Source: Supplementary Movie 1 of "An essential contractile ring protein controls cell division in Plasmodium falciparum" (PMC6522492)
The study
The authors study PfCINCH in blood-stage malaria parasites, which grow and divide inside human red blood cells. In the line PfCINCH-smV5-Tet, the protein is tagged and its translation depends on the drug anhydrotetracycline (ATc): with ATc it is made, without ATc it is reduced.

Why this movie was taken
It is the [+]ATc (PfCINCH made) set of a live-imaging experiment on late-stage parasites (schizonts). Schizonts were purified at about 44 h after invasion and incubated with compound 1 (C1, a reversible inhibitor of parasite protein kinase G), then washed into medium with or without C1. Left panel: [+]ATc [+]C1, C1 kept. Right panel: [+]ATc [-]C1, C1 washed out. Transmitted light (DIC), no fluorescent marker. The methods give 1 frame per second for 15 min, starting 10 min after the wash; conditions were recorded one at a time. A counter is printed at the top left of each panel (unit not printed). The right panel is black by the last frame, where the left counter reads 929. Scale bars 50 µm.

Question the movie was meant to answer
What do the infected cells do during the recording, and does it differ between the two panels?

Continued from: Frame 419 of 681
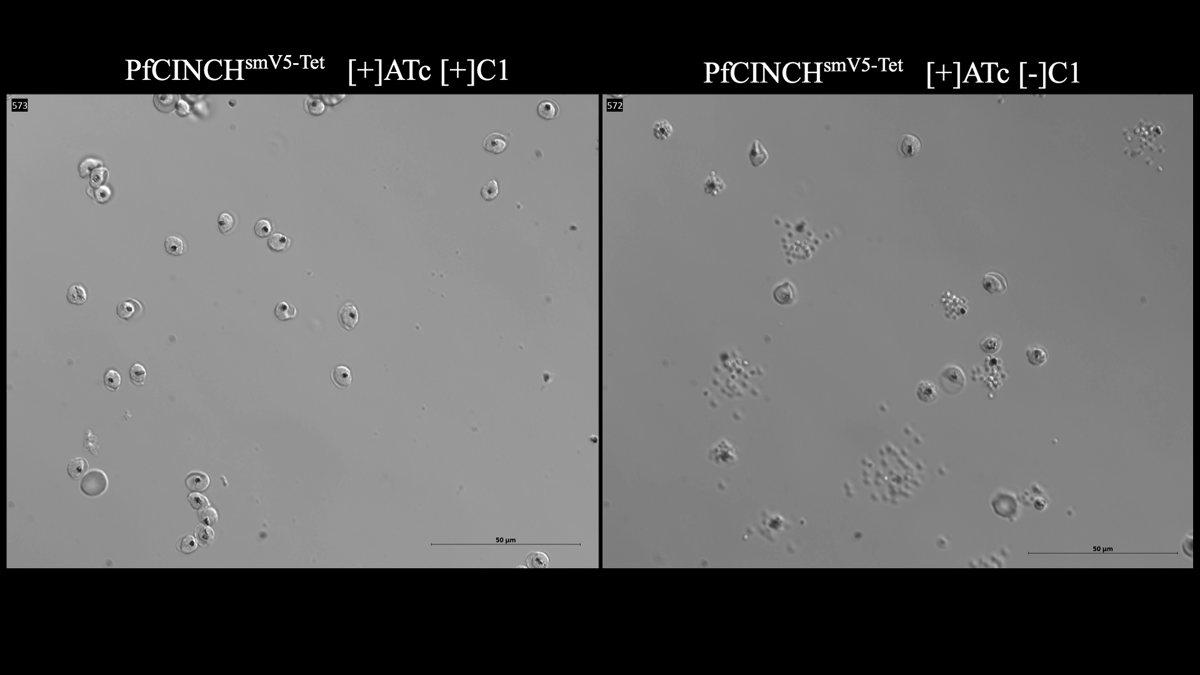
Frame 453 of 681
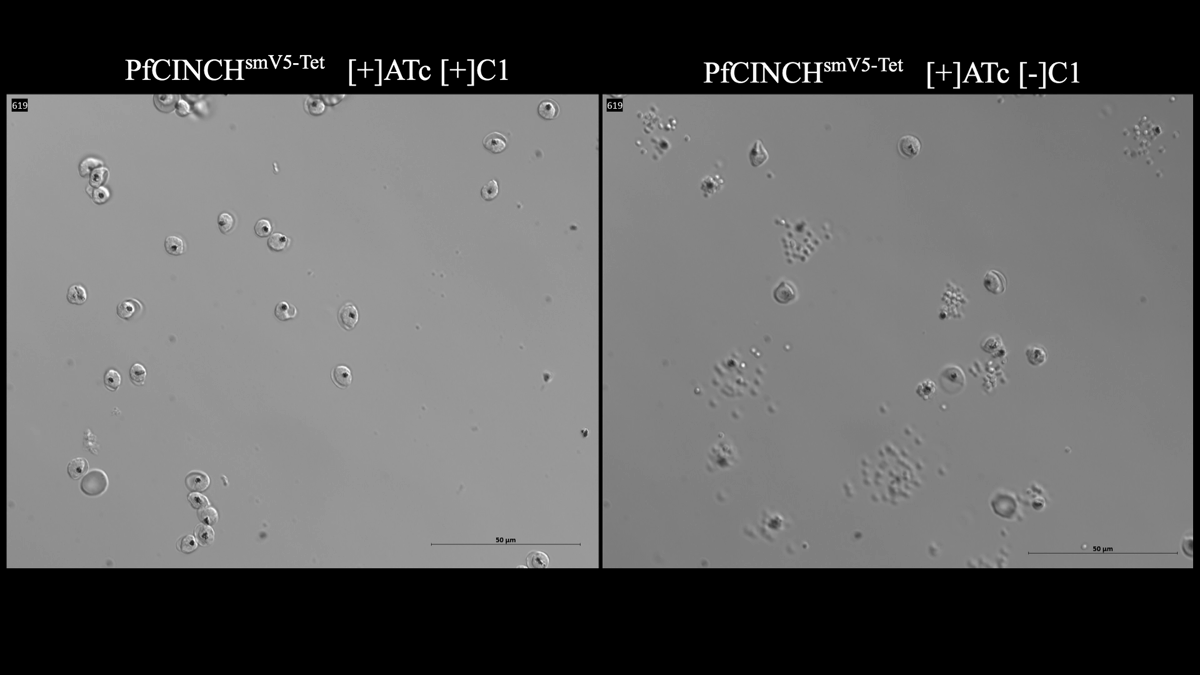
Egress claims another washout schizont, again as a brief rupture after a short granular phase. The one at the field edge near the pointed schizont is compact at counter 579 but open by 586. Its merozoites then spread more slowly, to roughly 15 µm by 619. If the unit is seconds, this is about 20 minutes after washout.

Other cells let go gradually. The ragged schizont near the pointed infected cell sheds a merozoite by about 580 and more from 599. The one beside the large pale infected cell turns granular at about 580, loses its pale host rim and releases a few merozoites from about 599, so its host cell has opened although most daughters stay together. In the cluster that opened by 572, merozoites stay close while the hemozoin ball shifts along the edge, so host rupture does not guarantee rapid separation. Residual membrane or adhesion probably holds them, rather than incomplete division, since individual merozoites are distinct.

The merozoite-sized body stays on the rim of the uninfected red cell until about 586 and is no longer distinct there by 591. It may have entered, detached or moved out of focus; the frames cannot tell. The red cell stays smaller than before contact.

The smoother washout cells remain closed, as do all C1-held schizonts, consistent with continued PKG block.

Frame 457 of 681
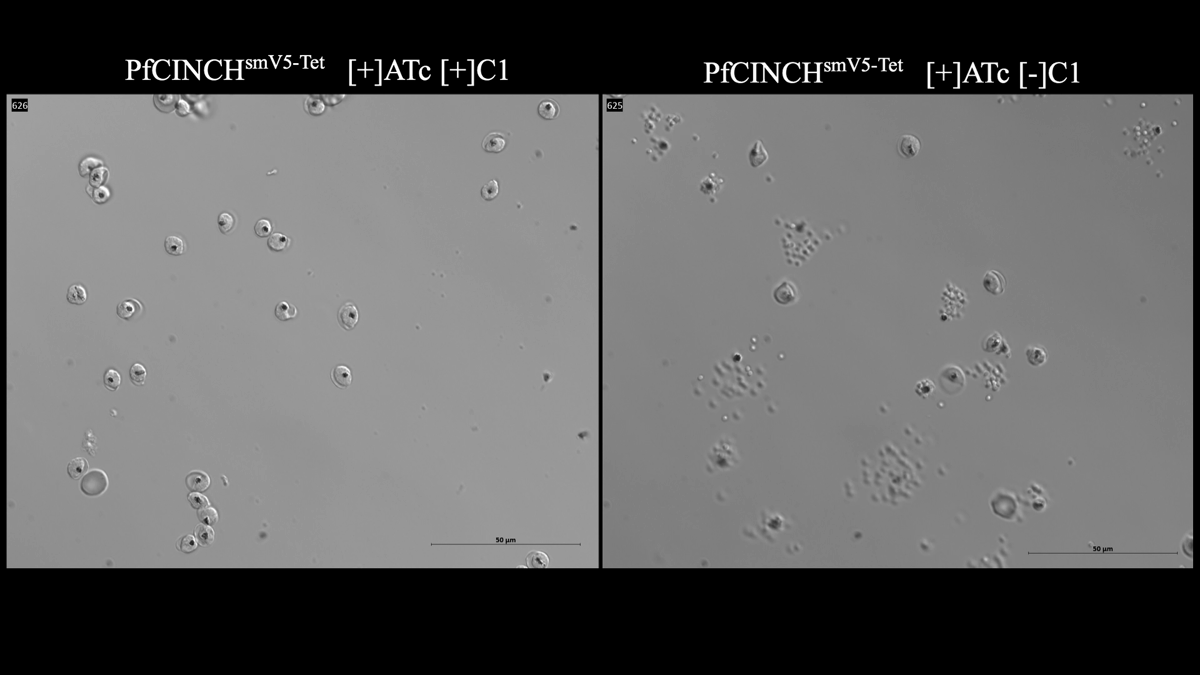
No further washout schizont ruptures in these six or so counter units. The cells already open are still separating daughters from waste. In the cluster beside the pale infected cell, the merozoites now sit clear of a neighbouring closed schizont. A dark mass, probably their hemozoin-bearing residual body, stays stuck to that schizont's flank. The schizont's own pigment and highlights shift while its outline holds, so it has probably just turned. In the cluster near the angular schizont, the dark hemozoin ball moves only 2 to 3 µm and looks sharper, partly from focus. This looks like passive drift rather than a new burst.

The small opened schizont on the other side of the pale cell remains a rosette of merozoites around central pigment, supporting the idea that they can stay attached after the host opens. One merozoite lies near the pale cell's edge, but that cell is already infected and nothing suggests invasion. The C1-held schizonts remain closed, consistent with continued PKG block.

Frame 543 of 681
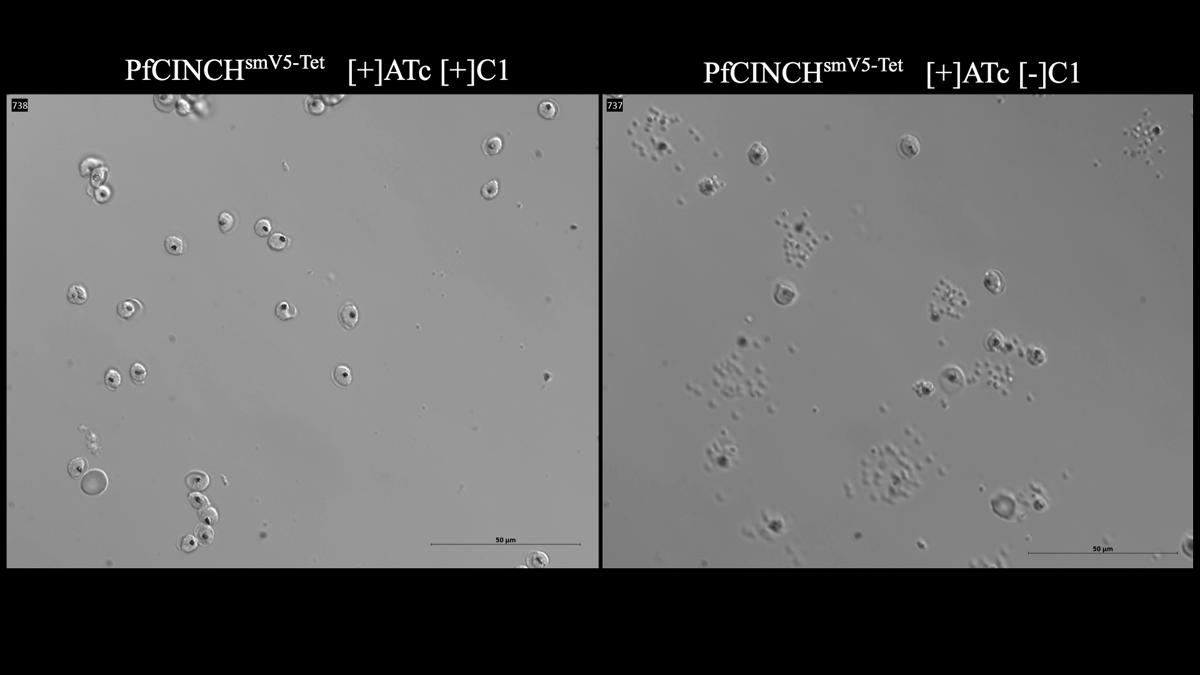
The washout culture has moved from rupture to slow dispersal: no further schizont clearly opens between counters 625 and 737, up to about 22 minutes after washout if the unit is seconds. The ready parasites have probably mostly released. The remaining closed cells, including the one with the clear host crescent, may be too immature to respond to PKG reactivation, or simply slower.

One closed cell does advance. The pointed schizont, drawn out since the start, has its pigment move abruptly toward its centre between 678 and 684. It then rounds steadily, from about 1.3 times longer than wide to about 1.1, while its projected area stays near 56 µm² and its contents become bumpier. A cell merely tipping end-on should look smaller, so rounding of the vacuole before egress is the better reading; in other work this swelling comes minutes before release (PMC3564835). Turning may explain the first jump in pigment.

Merozoites separate unevenly. The cluster at the field edge near this schizont widens gradually from roughly 12 to 24 µm, whereas the rosette beside the pale infected cell stays bound around its pigment, so residual membrane or adhesion probably persists there. In the cluster near the angular schizont, the hemozoin ball drifts another 6 µm or so. The uninfected red cell that merozoites had touched shrinks slightly further. A small body, probably a merozoite, sits against the crescent cell at 724, without evidence of invasion.

All C1-held schizonts remain closed, consistent with continued PKG block.

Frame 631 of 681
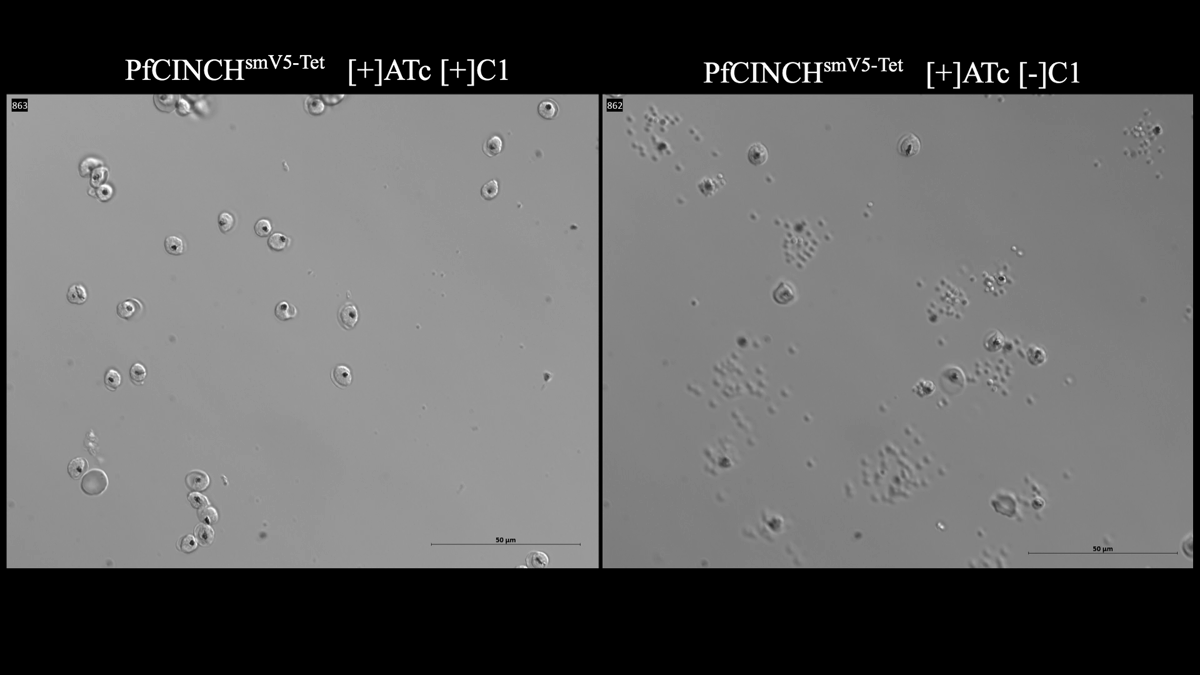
Another washout schizont reaches egress late: the one with the clear host crescent, beside an already opened cluster. Distinct grains appear in its parasite from about counter 763 while a thin host rim still surrounds it, then the rim fades and is gone by about 820. The merozoites stay as a compact group of 9 to 10 µm around the hemozoin until 842. They open abruptly, spanning about 14 µm by 848 and still about that at 862, some 24 minutes after washout if the unit is seconds. In other work, merozoites become more visible when the vacuole breaks, and the host membrane turns leaky just before it ruptures (PMC8167364); the grains and fading rim probably reflect these steps, here spread over about 80 units. My suggestion that this cell was too immature now looks wrong; it was slower.

The pointed schizont keeps rounding and becomes nearly circular, with central pigment and lumpy contents, but stays closed. It has probably reached a pre-egress stage, since a cell that had only turned would be expected to show its point again. The angular schizont near the opened clusters does not change in this way.

The uninfected red cell beside the opened schizont becomes smaller and scalloped at its edge. In other work red cells crenate after invasion (PMC4344246), but no parasite can be seen inside, so merozoite contact or osmotic stress remain possible. The rosette beside the pale cell stays bound, and older clusters barely widen. C1-held schizonts remain closed, so the contrast continues to support PKG-dependent egress.

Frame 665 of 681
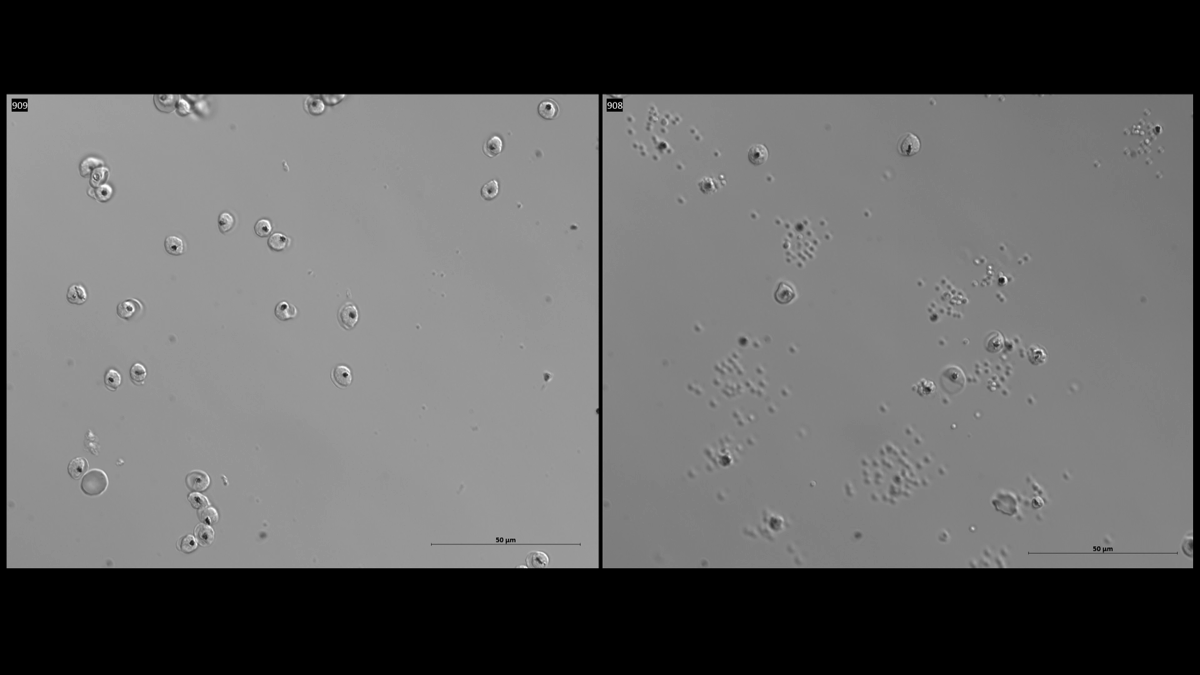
The last schizont to open is now scattering its daughters, and no other washout schizont clearly ruptures. Its merozoites loosen from a cluster of about 14 µm at counter 862 to about 17 µm by 868 and then spread little further to 908, roughly 25 minutes after washout if the unit is seconds. The hemozoin stands out as a compact dark ball at the cluster's edge from about 875, probably in the residual body, so these daughters, too, look individually divided and free of the waste. The opening was brief, and what follows looks like passive drift.

The rosette beside the pale infected cell still holds around its pigment, and older clusters barely change. The formerly pointed schizont stays round and lumpy but closed, so it may be close to release. The angular schizont and several smooth washout cells also remain closed, either not ready or slower. The uninfected red cell touched by merozoites stays shrunken and becomes more crenated. Small free bodies, probably loose merozoites, drift past other host cells, and no entry can be seen.

Every C1-held schizont in view remains closed, so the contrast between panels persists, as expected if blocked PKG prevents egress.

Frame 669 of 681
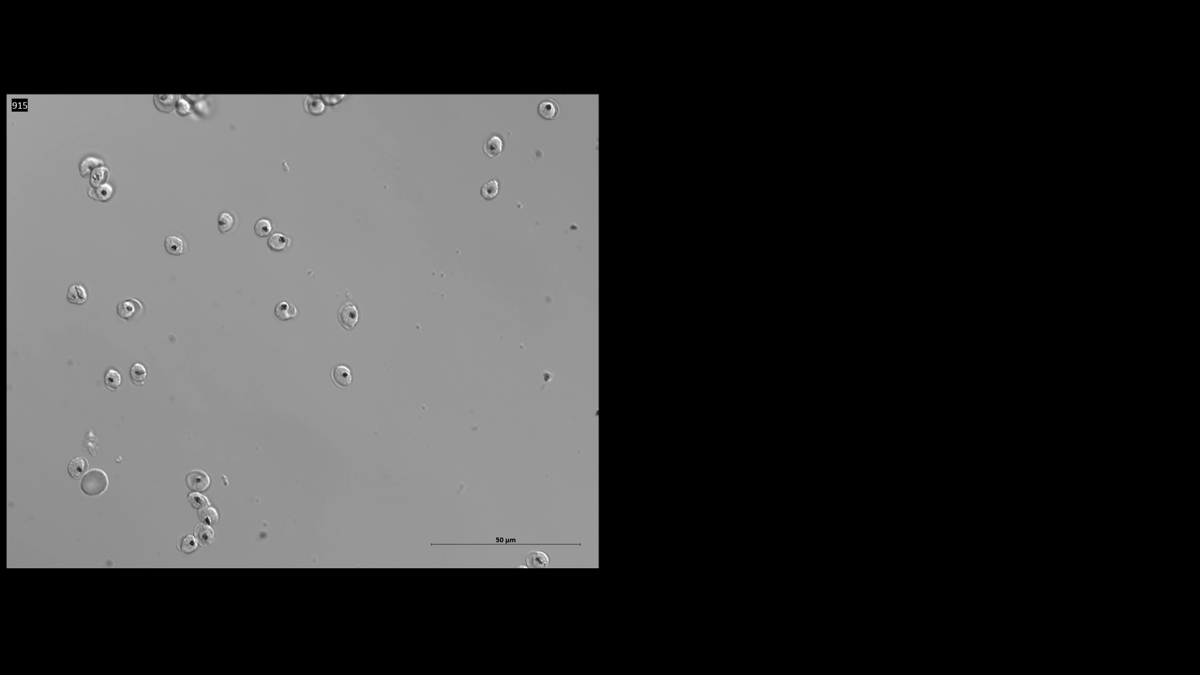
The C1-held schizonts stay closed through counter 915, about 25 minutes into the experiment if the unit is seconds. Each keeps its outline and compact hemozoin, with no scattered merozoites, as expected while protein kinase G stays blocked. The washout cells were also incubated with C1 before it was removed, and many of them egressed, so the drug probably holds competent parasites reversibly rather than killing them. This panel alone cannot show that each held cell is still viable.

The washout panel goes black because its recording has ended, so the loss of cells there is not biological. At their last view, at 908, many washout schizonts had released separate merozoites, while the angular one and several smoother ones were still closed. Whether those were immature, unresponsive or only slower cannot now be settled, and neither can the fate of the rosette still bound around its pigment. The conditions were recorded separately, so the contrast rests on one field each.

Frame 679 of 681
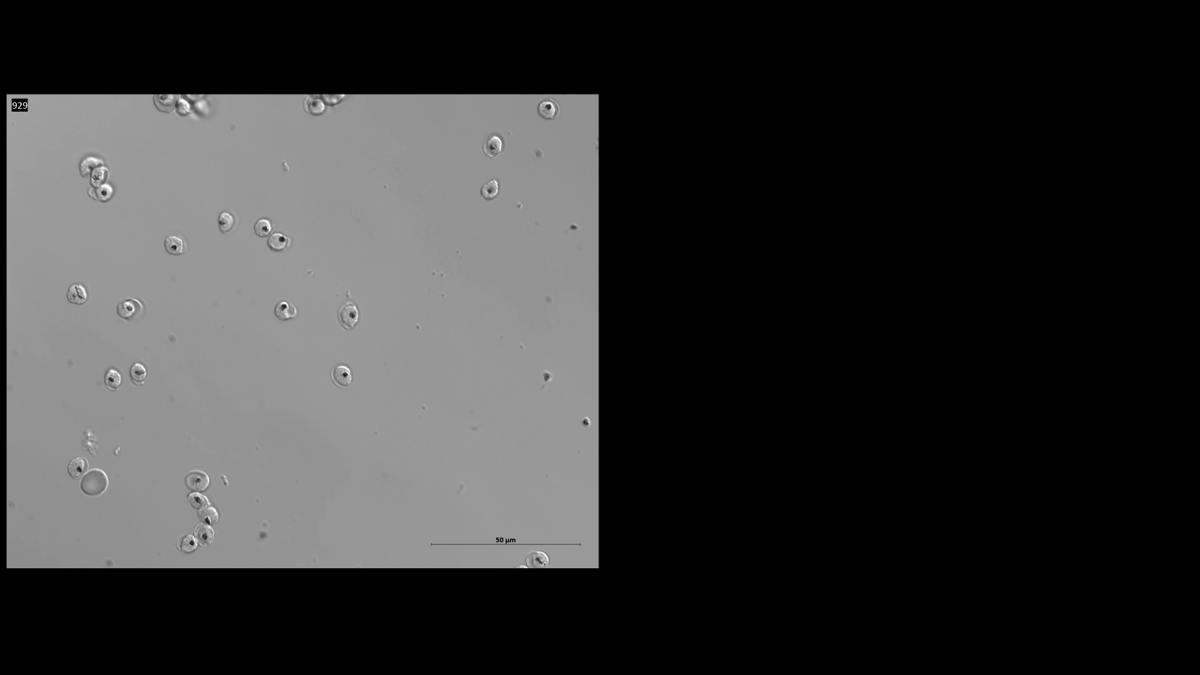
The C1-held schizonts end the recording still closed, at counter 929, about 25 minutes into the experiment if the unit is seconds. Over these 14 counter units, each keeps its host outline and compact hemozoin, with no granular loosening, collapse or shedding of merozoites, as expected if protein kinase G stays blocked upstream of membrane breakdown.

The only newcomer is a dark, granular body about 3 µm across, which drifts in from the field edge by about 5 µm. It is probably free hemozoin in a residual body or parasite remnant, like the dark bodies already lying free here. No schizont in view ruptured to produce it. It may come from a cell that broke or egressed earlier or elsewhere, so it does not show escape from the block, though egress outside the field cannot be excluded.

Overall, washout schizonts released merozoites asynchronously while C1-held ones did not. With PfCINCH made, parasites could thus divide and egress; its requirement needs the −ATc comparison.

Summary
Each schizont packs daughter merozoites inside a vacuole within a red cell. Protein kinase G normally starts the protease cascade that opens the vacuole and then the host membrane; C1 blocks that start. With C1 kept, every schizont in view stayed closed to counter 929. After washout, none opened for about 340 units. If these are seconds, the first rupture, at about 350 to 355, came about 16 minutes after washout. Twelve more followed between about 450 and 585, each cell at its own time, and a last one at about 845, so 14 of the 21 infected cells in view had opened by the end. Most first turned into compact clusters of distinct grains for roughly 5 to 45 units, about 80 in the last, probably as the vacuole broke and merozoites loosened inside. Two also showed a host crescent or rim disappear before release. Clusters then widened slowly, with hemozoin left in a dark ball, probably the residual body. A pointed schizont rounded from about 684 and was still closed at 908, as were an angular one and several smooth ones. No merozoite was seen to enter a cell, but the uninfected red cell deformed, then crenated, after merozoites were released beside it.

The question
The movie answers this clearly for these two fields: schizonts freed from C1 rupture asynchronously and release individual merozoites, while C1-held schizonts stay closed. Both sets look closed at frames 1 and 161; the contrast is plain at frames 395 and 543. Frame 679 shows C1-held cells still closed, after the washout recording has ended. This fits reversible arrest by PKG inhibition. It is only a partial answer beyond that: there is one field per condition, recorded separately, DIC cannot show vacuole rupture or PKG activity, and held cells were not shown to be viable. In the paired −ATc washout movie many host cells also open, but often leave clumps of a few large bodies around pigment instead of many small merozoites, so PfCINCH appears to matter for separating daughters more than for starting egress.

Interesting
First, appearance predicts egress shortly beforehand. Rounding, then sudden granularity, preceded most openings, including that of a cell which had long looked smooth. In other work the vacuole swells minutes before release (PMC3564835) and merozoites become more visible when it ruptures (PMC8167364). Confidence is fairly high for the sequence, moderate for the membrane step it reports, because rolling and one change of focus also alter appearance. A vacuole-membrane marker would test it.

Second, release varies. The first cell opened in under 15 units, several spread at a similar pace, and others shed slowly or stayed as a bound rosette to 908. Weak membrane recoil, retained membrane or adhesion could explain this. The first cell held two hemozoin foci, left two dark bodies and made an unusually large cluster, so two parasites probably shared it. Labelling both membranes, and adding a protease inhibitor such as E64, could separate the causes.

Third, the uninfected washout red cell lost about a fifth of its outline area and became oval between about 525 and 547, a merozoite-sized body then ran along its rim until about 586, and the cell crenated progressively to 908. Its C1-panel counterpart stayed round. Its earlier dimple came before any release and needs no merozoite. In other work such deformation often precedes invasion and crenation follows it (PMC4344246). Confidence that merozoites caused the change is moderate; whether one entered is unknown. Labelled merozoites, with heparin to block the interaction, would test it.

